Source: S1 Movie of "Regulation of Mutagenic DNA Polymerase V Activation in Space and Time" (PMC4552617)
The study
The authors use single-molecule fluorescence microscopy in living Escherichia coli to follow UmuC, a subunit of the error-prone DNA polymerase V, which is produced as part of the SOS response to DNA damage. They ask how its amount and its position in the cell are controlled after UV irradiation.

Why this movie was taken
It is a fast recording of UmuC in wild-type (recA+) cells, strain EAW282, 60 min after 254 nm UV light; the dose for this movie is not stated. Chromosomal umuC is fused to the red fluorescent protein mKate2. The strain also carries DnaX-YPet, a replisome marker, but the caption describes only UmuC-mKate2 fluorescence. Left panel: bright field, showing the cell outlines. Right panel: fluorescence of the same field, shown in grey; brighter means more mKate2 signal. mKate2 was excited with a high-intensity 568 nm laser. 96 frames of 34 ms each; the printed clock runs from 0.000 to 3.230 s. Scale bar 5 µm.

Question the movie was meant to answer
Where in the cells is the UmuC-mKate2 signal at this time after UV, and does it move or change over a few seconds?

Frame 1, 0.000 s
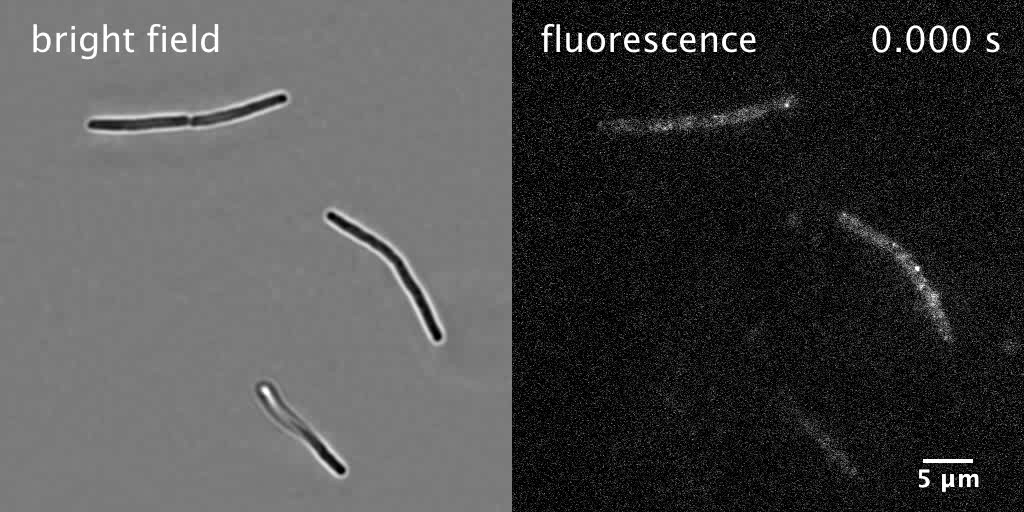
These *Escherichia coli* cells are an hour into the SOS response to UV damage. Lesions stall replication, RecA filaments form on the exposed single-stranded DNA, and these trigger LexA self-cleavage, which derepresses the SOS genes, including umuDC. RecA filaments also promote cleavage of UmuD to UmuD′, and UmuD′₂C, activated with RecA and ATP, becomes polymerase V, which copies past lesions at the cost of mutations. Cells therefore restrain UmuC in both amount and place. Other work holds that UmuC is kept at the membrane until it binds UmuD′₂, about 45 min after induction, and then enters the cytosol [PMC6375631], so at 60 min both populations could be present. This recording asks where UmuC is and how fast it moves.

The cells are long, about 17 µm in the curved one, consistent with SOS-blocked division. The uppermost pair, joined at a constriction, is probably two filaments not yet separated. UmuC-mKate2 is present along the bodies of these cells as a grainy signal, with a few compact foci: one near the pair's tip that faces the curved cell (its inner tip), another beside the bend of the curved cell. The foci could be membrane-held or DNA-bound molecules, or small clusters; one frame cannot decide. The lowest cell, dimmer and with uneven bright-field contrast along part of its length, probably holds less UmuC and may be damaged.

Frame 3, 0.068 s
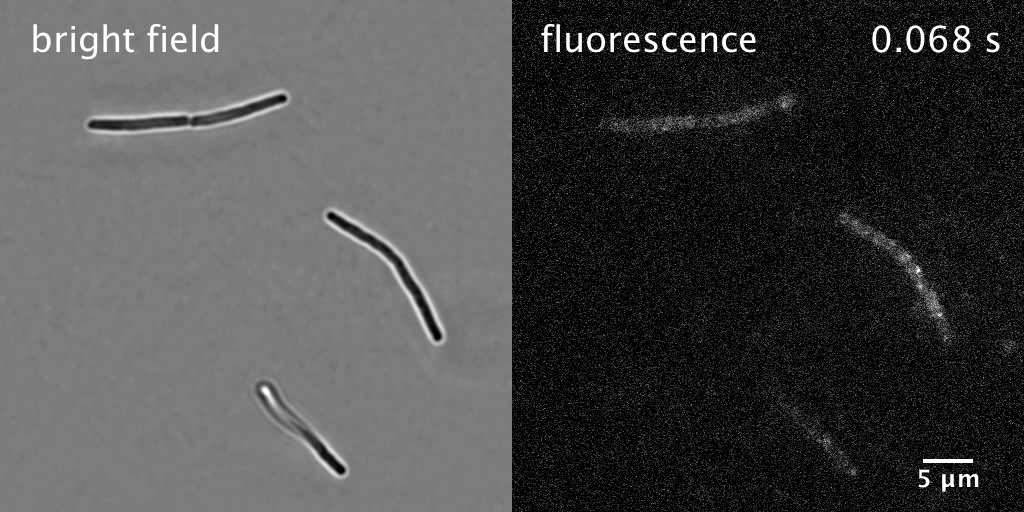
At least some UmuC is held or slowed in these cells. In the curved cell, the focus beside the bend stays within about 0.2 µm of the same place for all three exposures, while a freely diffusing cytosolic protein would probably travel most of a micrometre or more in 68 ms and smear out. Attachment to the inner membrane, binding to DNA or clustering could all explain this, since slow membrane diffusion would hardly show over so short a time.

UmuC near the pair's inner tip is slow too: its sharp focus loses about half its peak brightness by 0.034 s and blurs somewhat, but the remaining spot lies within about 0.3 µm of the start. A compact spot also appears toward the curved cell's lower end at 0.068 s. Molecules may be moving, being captured or released, or bleaching, but single-frame brightness also fluctuates with photon noise. The slight overall dimming is more likely mKate2 bleaching under the strong laser than UmuC degradation, which takes minutes.

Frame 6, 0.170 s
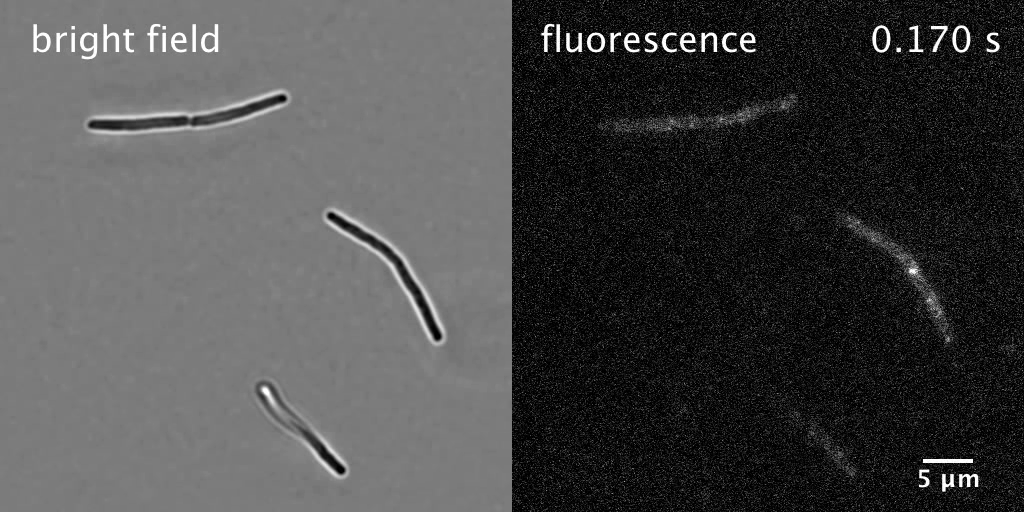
UmuC near the bend of the curved cell stays concentrated in one focus but is not quite fixed. Over about 0.1 s the focus shifts by roughly 0.5 µm, from one flank toward the opposite side, while the cell outline stays put. That is far slower than free cytosolic diffusion, and would fit a molecule or small cluster diffusing slowly on the inner membrane. So short a track cannot exclude a mobile DNA-bound complex, or one focus fading beside another. The focus also brightens as the surrounding signal fades. Probably it moved into better focus, slowed or gained a molecule; UmuC synthesis is too slow to explain it.

UmuC near the pair's inner tip also stays: its weaker spot keeps within about 0.1 µm from 0.102 to 0.170 s, against one flank of the cell. The compact spot toward the curved cell's lower end keeps its place from 0.068 to 0.136 s, so photon noise now looks an unlikely explanation for it. By 0.170 s it is gone, through bleaching, release or loss of focus. A weaker spot lies more than 1 µm nearer the bend, but I cannot link the two. Elsewhere UmuC remains diffuse and grainy along the cells.

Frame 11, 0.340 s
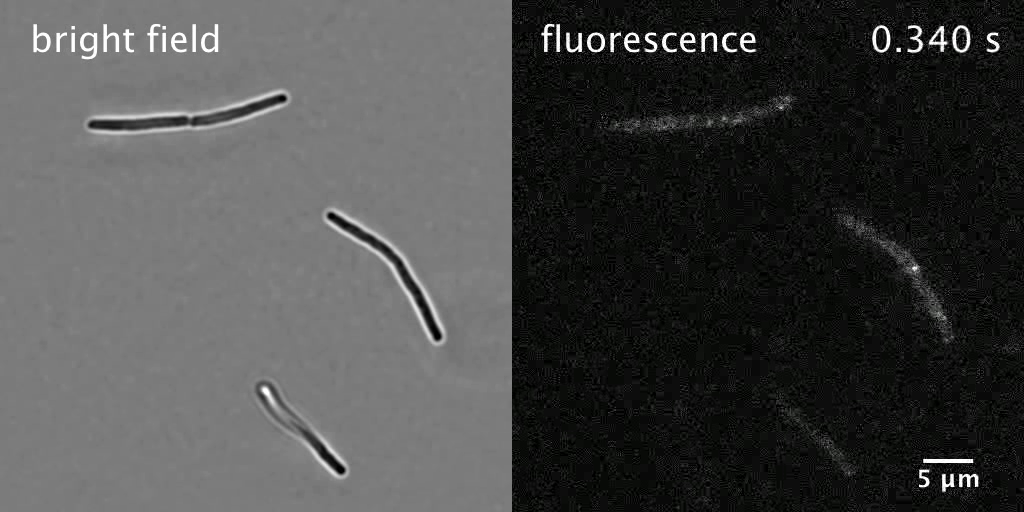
UmuC by the bend of the curved cell keeps moving slowly for another 70 ms, then drops out of view. Through 0.238 s the focus continues in the same direction, so since the first exposure it has crossed nearly the whole width of the cell, about 0.9 µm in 0.24 s. Its mean squared displacement grows steadily, at a few tenths of a µm²/s. Inner-membrane proteins in *E. coli* diffuse at roughly 0.1 to 0.4 µm²/s, and free cytosolic protein about 30 times faster than the upper value [PMC4276291], so the motion fits UmuC sliding on the membrane. The focus is gone in the next exposure, then one is visible again at 0.340 s, about 0.4 µm from its 0.170 s position. A loss within one 34 ms exposure suggests one or a few molecules rather than a large cluster. mKate2 may have blinked, or a second UmuC may have arrived.

The weaker spot farther down this cell lasts until about 0.272 s, so it too is probably held or slowed UmuC. UmuC near the pair's inner tip keeps its place to 0.238 s, and the spots there at 0.306 and 0.340 s lie about 0.6 µm apart. Most UmuC remains spread along the cells.

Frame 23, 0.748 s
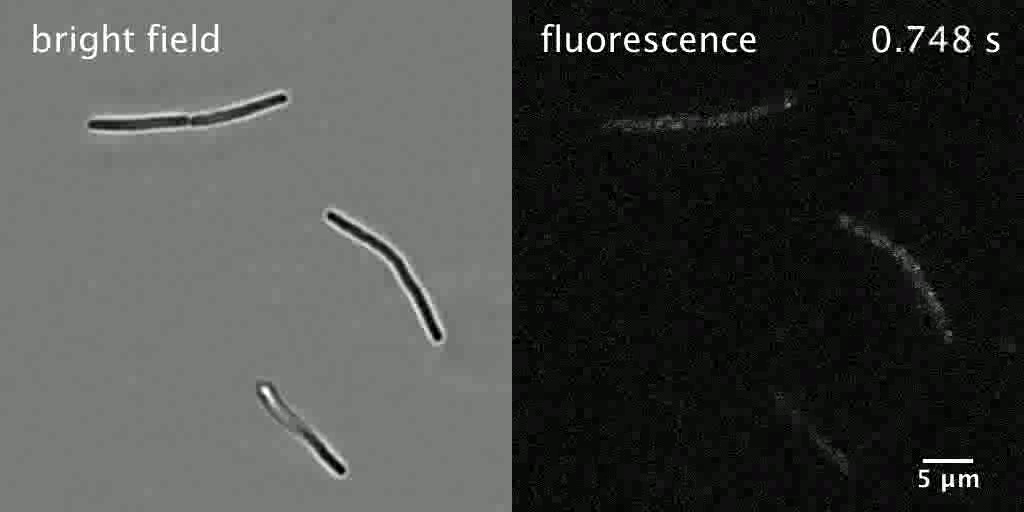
UmuC by the bend of the curved cell loses its bright concentrated focus: by 0.408 s only weaker, broader signal remains there, and for the rest of the interval the focus does not regain its earlier brightness. Bleaching of one or a few molecules probably explains this, but release into faster diffusion would look similar.

Other UmuC molecules remain slow for longer. A spot near the pair's inner tip, against one flank, holds nearly the same position from 0.340 to about 0.680 s, then by 0.714 s signal lies roughly 0.5 µm closer to the tip. This could be slow membrane diffusion or a second molecule. Another faint spot in the curved cell's lower half keeps its place from about 0.544 to 0.748 s, though video compression hardly refreshes the cells in this stretch and may prolong such weak texture.

With no sustained bright focus left, most visible UmuC is spread along the cells, which gives little sign of stable assembly at a few repair sites. The continued overall dimming still fits mKate2 bleaching, while the cells' outlines stay unchanged.

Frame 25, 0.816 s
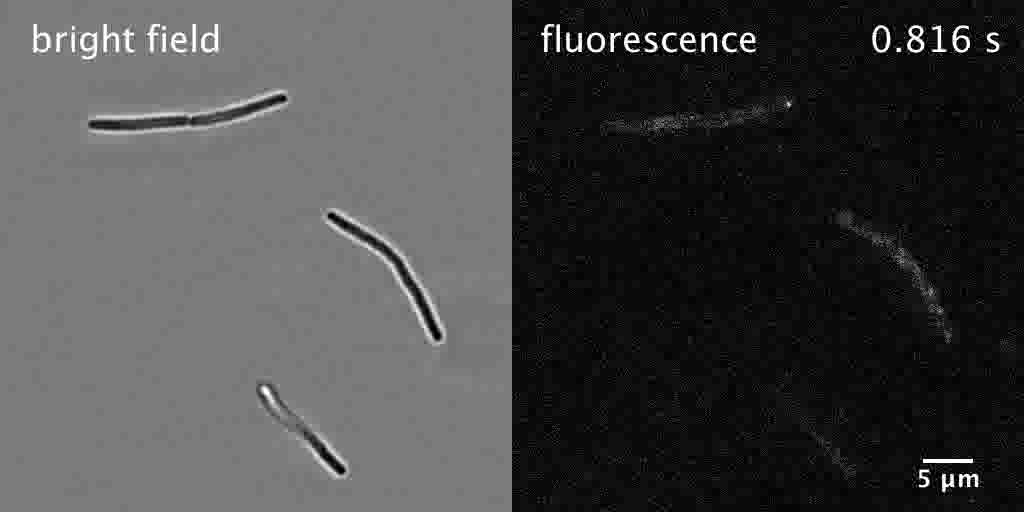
UmuC near the pair's inner tip is held almost still. The spot there stays within about 0.1 µm of one place in all three exposures, against one flank of the cell, then becomes compact and brighter at 0.816 s. A molecule that slowed or came into focus, or a second molecule arriving, could explain the brightening, although the compressed image is also refreshed at that exposure. Lying roughly 1 µm from the cell tip, this UmuC could be on the polar membrane or on DNA at the nucleoid's edge, so position alone does not separate the two.

In the curved cell, a UmuC spot appears below the bend at 0.782 s and is gone by the next exposure. The faint spot farther down this cell is only weakly visible after the image refreshes, within about 0.3 µm of where it was, so slow UmuC there remains plausible but unproven. Most UmuC still lies spread along the cells.

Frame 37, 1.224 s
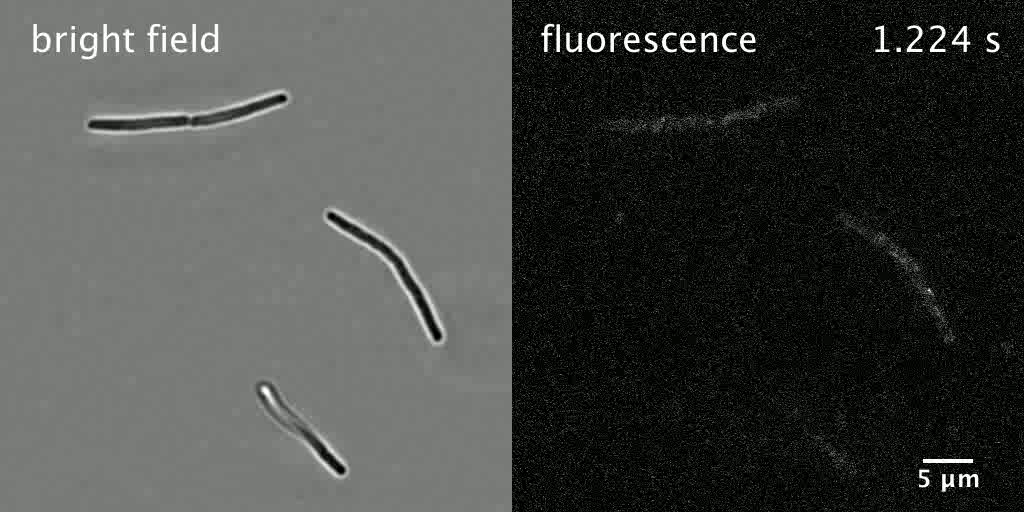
UmuC in the curved cell's lower half stays confined near one place. A spot there is clear by 1.020 s and keeps within about 0.3 µm of its mean position until 1.224 s, when it is sharp in a freshly refreshed image, so compression did not create it. Its displacement does not keep growing with time, unlike that of the earlier focus at the bend, which crossed about 0.9 µm in 0.24 s. DNA binding would fit such confinement, but so would a slow or trapped membrane complex. A weak spot lay within about 0.3 µm of this place at 0.816 s. One bound molecule may have blinked or left focus, or a second UmuC may have reached the same site.

UmuC near the pair's inner tip creeps about 0.2 µm tipward and remains visible at 0.884 s, after roughly half a second of slow movement there, but is lost by 0.918 s, probably through bleaching or release. A weak spot nearer the tip at 1.156 s is gone by 1.224 s. At the extreme lower tip of the curved cell a faint spot keeps returning, the first sign of UmuC in that cap. Most UmuC remains spread along the cells.

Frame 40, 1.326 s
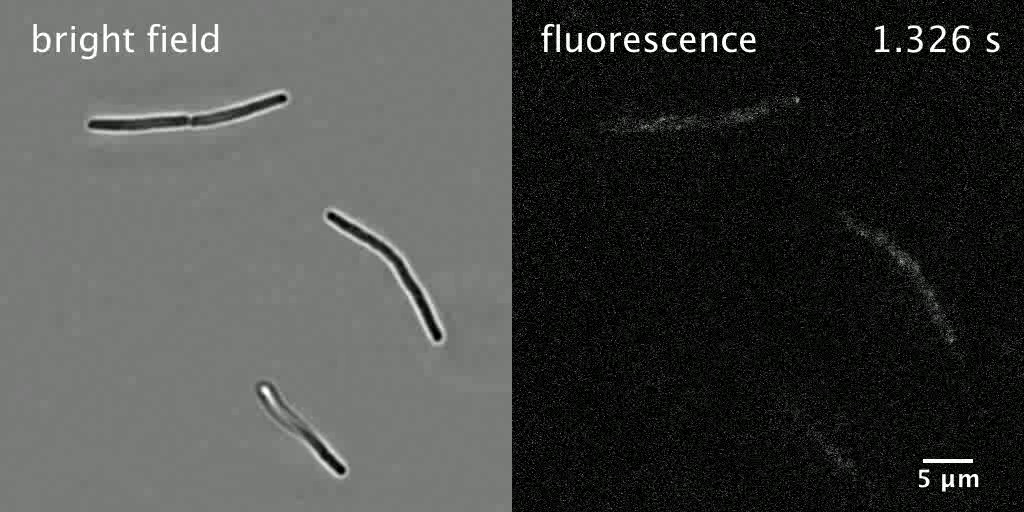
UmuC is now held at the extreme inner tip of the uppermost pair, farther out than the spot seen there before. Only weak signal lies there at 1.258 s, but a compact spot is clear at 1.292 s and stays within about 0.2 µm at 1.326 s. In *E. coli* the nucleoid usually leaves the polar cap free of DNA, so this position favours UmuC on the polar inner membrane over a lesion-bound polymerase. A small cluster trapped in the cap is also possible, and two sharp exposures cannot show how long it stays.

UmuC in the curved cell's lower half remains a sharp focus until 1.258 s, then abruptly weakens, leaving faint signal at nearly the same place. Most of that fluorescence was therefore confined within about 0.3 µm of one point for roughly 0.24 s. Bleaching or release of one or a few molecules is the likeliest reason for the drop; blinking is another. The faint spot at this cell's lower tip is still there. Around the bend, small bright points change between exposures without a trackable focus, and most UmuC remains spread along the cells.

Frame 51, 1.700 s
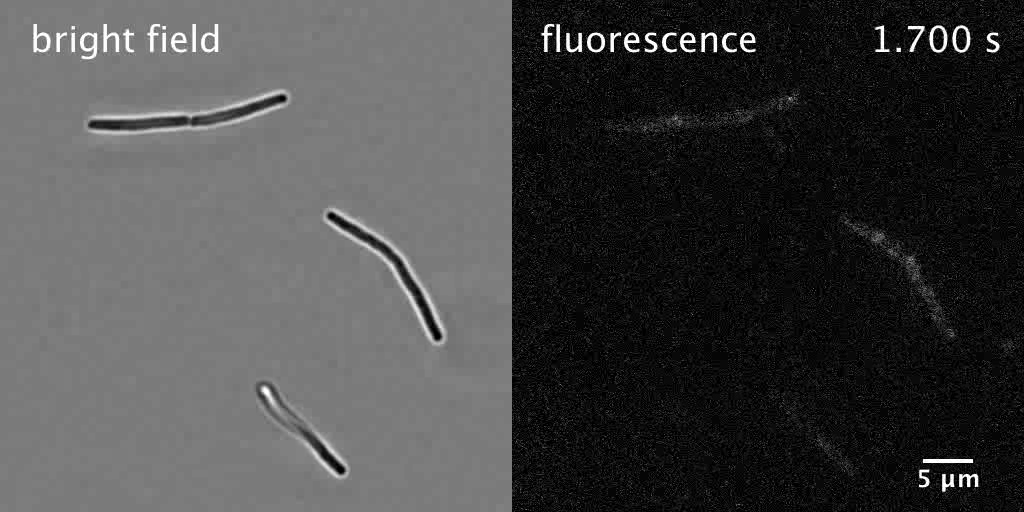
UmuC in the pair's outer cell becomes the most firmly held so far. A focus about 3.3 µm from the constriction appears at 1.394 s, is brightest near 1.462 s and moves less than 0.1 µm in the five exposures from 1.428 to 1.564 s, before it weakens and is lost after 1.632 s. Free membrane diffusion would have carried it several tenths of a micrometre, as it did the early focus at the curved cell's bend. Binding to DNA, for example at a lesion, therefore fits better, though a firmly anchored membrane complex would look the same.

In the curved cell's upper arm, UmuC present weakly at 1.326 s concentrates into a broad patch by 1.394 s and stays within about 0.2 µm to 1.700 s. The patch is wider than a single focus and sometimes shows two points, so several molecules probably share it.

UmuC at the pair's inner tip dims at 1.394 s, returns to the same place by 1.462 s and stays until about 1.564 s; at 1.700 s signal lies roughly 0.6 µm inward. This strengthens the case for retention at the polar membrane, with blinking or a second molecule explaining the gap. Small spots also reappear at the bend from 1.564 s, shifting downward between exposures. Much of the UmuC still lies spread along the cells.

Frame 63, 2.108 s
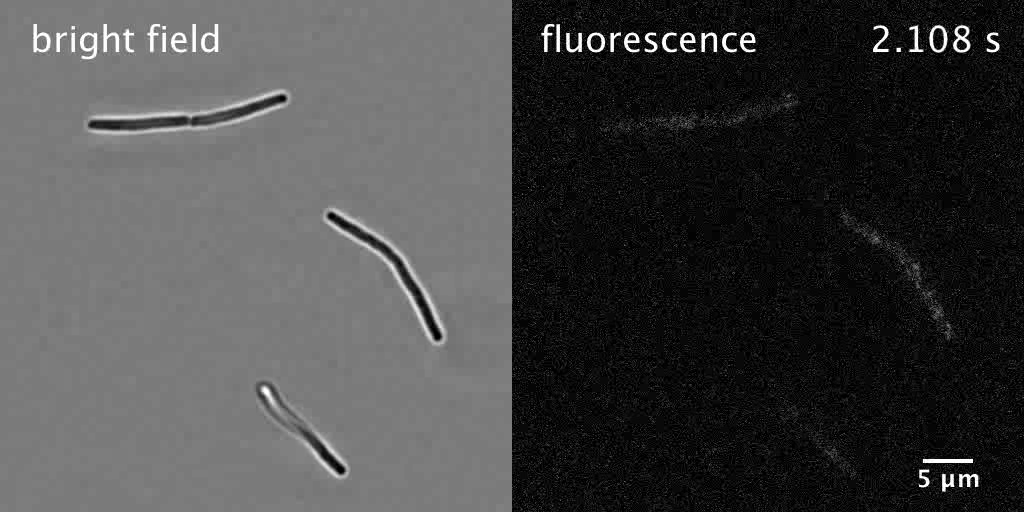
UmuC is slowed just below the bend of the curved cell and then lost within about a quarter of a second. A focus appears there by 1.768 s, wanders over roughly 0.5 µm until 1.972 s, is brightest at 1.904 s, and has faded by 2.040 s. That wandering, about 0.2 µm²/s, is what inner-membrane proteins show [PMC4276291], so slow membrane diffusion explains it without DNA binding; it contrasts with the nearly motionless focus just seen in the pair's outer cell. The brief brightening could be a second UmuC or better focus, and the loss could be bleaching or release. Weaker spots had been stepping from the bend toward this place, so the molecule may have drifted in, but I cannot link them securely.

UmuC also pauses about 2 µm from the curved cell's upper pole from 1.768 to 1.836 s, and faint spots come and go about 1 µm from its lower pole. The upper-arm UmuC patch weakens but keeps its place to 2.108 s, about 0.7 s in all. This is the longest retention so far, perhaps from a stable complex or repeated arrivals at one site. In the pair, the inward-shifted tip signal becomes too weak to follow, leaving mostly spread UmuC.

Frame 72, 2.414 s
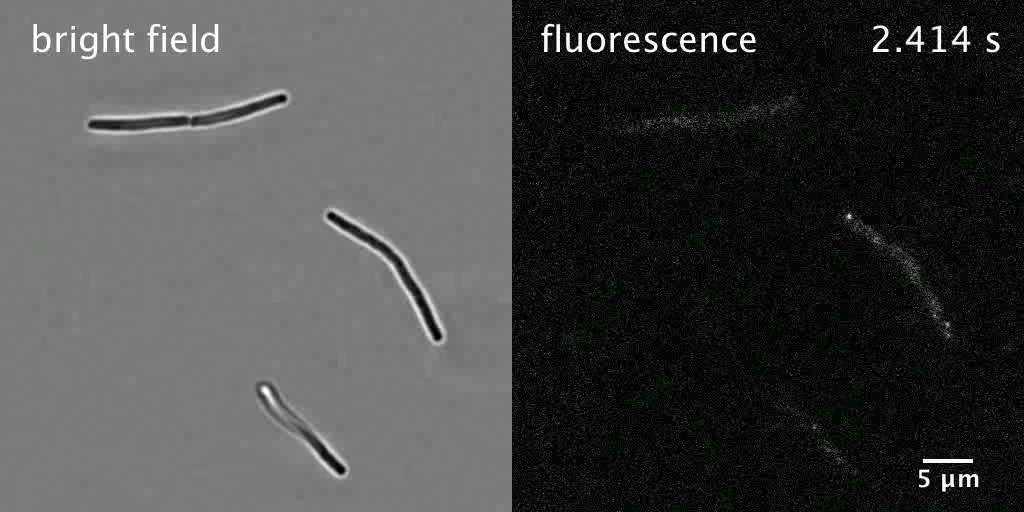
UmuC becomes concentrated at the curved cell's upper pole, a second place where polar retention is visible. A spot appears there by 2.312 s, moves roughly 0.4 µm toward the tip and becomes a sharp, bright focus at 2.414 s. One molecule slowing or coming into focus, or a second joining it, could explain the gain. Its place within the cap favours polar membrane over a lesion, as at the pair's tip, though 0.1 s cannot show stable retention.

In the pair, UmuC is again visible near the inner tip, now against the other flank: it stays within about 0.1 µm from 2.108 to 2.244 s, then weakens. Just below the curved cell's bend, a UmuC focus stays within a few tenths of a micrometre to 2.312 s, sharpest at 2.176 and 2.312 s and fainter between, so one slow molecule changing focus or blinking would explain it. Another slow spot in the lower half is sharp at 2.142 s and shifts little to 2.312 s. The upper-arm patch is still present at 2.414 s, after about 1 s, and hardly fades now. Most UmuC still lies spread along the cells.

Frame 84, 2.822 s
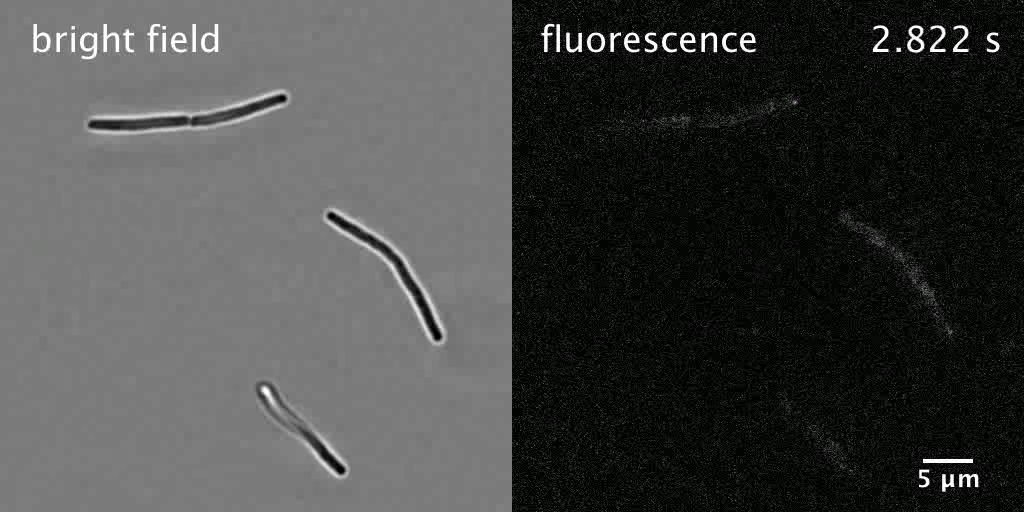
UmuC is retained at the curved cell's upper pole for about 0.3 s, then lost in steps. Its focus stays sharp and within about 0.3 µm from 2.414 to 2.618 s. By 2.652 s it has lost about half its brightness, it holds its place nearer the tip until about 2.754 s, and by 2.822 s the cap holds only diffuse signal. Two drops suggest a couple of molecules bleaching or leaving in turn, rather than a large cluster dispersing.

UmuC also reappears at the pair's inner tip: a focus clear at 2.516 s holds still to 2.686 s, then moves about 0.6 µm outward by 2.822 s. Such motion within a cap, around 0.2 µm²/s, fits slow membrane diffusion better than a fixed lesion-bound polymerase. A further spot near the curved cell's lower pole lasts for most of the interval and shifts about 0.6 µm tipward, so slow UmuC is now visible at both ends of this cell.

Not all slow UmuC is polar: one spot in the curved cell's lower half lasts from 2.516 to 2.686 s while crossing about 0.5 µm of the cell's width, the upper-arm patch persists, and a mid-body spot in the dim lowest cell fades after 2.482 s. Elsewhere UmuC remains spread and dimming.

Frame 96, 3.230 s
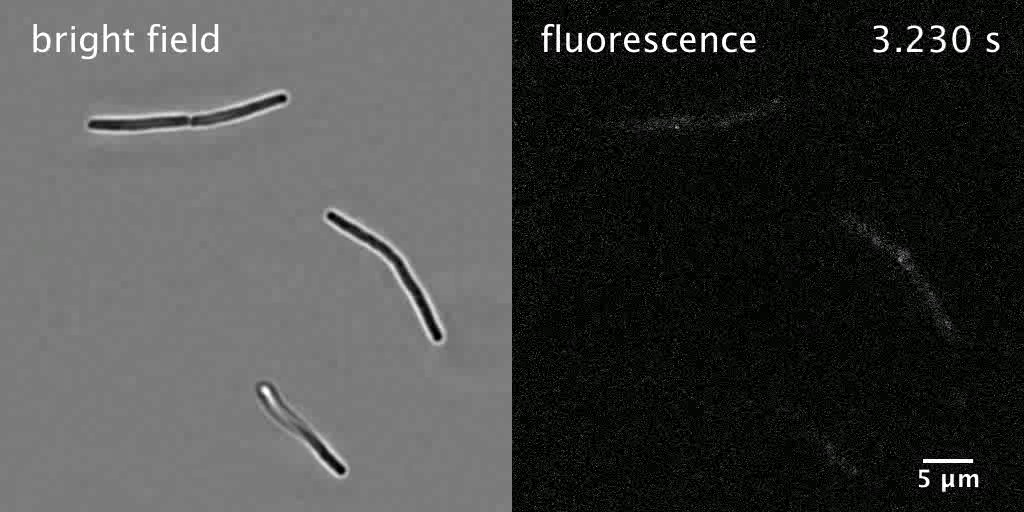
UmuC remains held at the pair's inner tip. Its focus stays within about 0.4 µm from 2.822 s, is visible in every exposure to 3.162 s, and is lost by 3.196 s. Followed from 2.516 s, this UmuC moved about 0.9 µm in 0.65 s without leaving the cap, the longest single track here. That strengthens the case for slow diffusion on the polar inner membrane, and the sudden end fits bleaching of one or a few molecules. UmuC near the curved cell's lower pole is sharp at 2.958 s, drifts back inward and stays visible to about 3.162 s.

UmuC is also briefly held away from the poles. A sharp focus appears about 3 µm from the curved cell's upper pole at 2.890 and 2.924 s, and another just below the bend, against one flank, moves less than 0.1 µm from 3.094 to 3.162 s; by 3.196 s signal lies instead more than 1 µm higher. In the pair's outer cell, a focus about 2.6 µm from the constriction holds within about 0.1 µm from 3.128 to 3.230 s. It lies some 0.7 µm from the 1.462 s focus, so it is probably not the same site.

Over 3.2 s, then, UmuC is mostly spread along the cells, with brief slow foci at poles and mid-body. Without the DnaX signal, none can be assigned to replisomes.

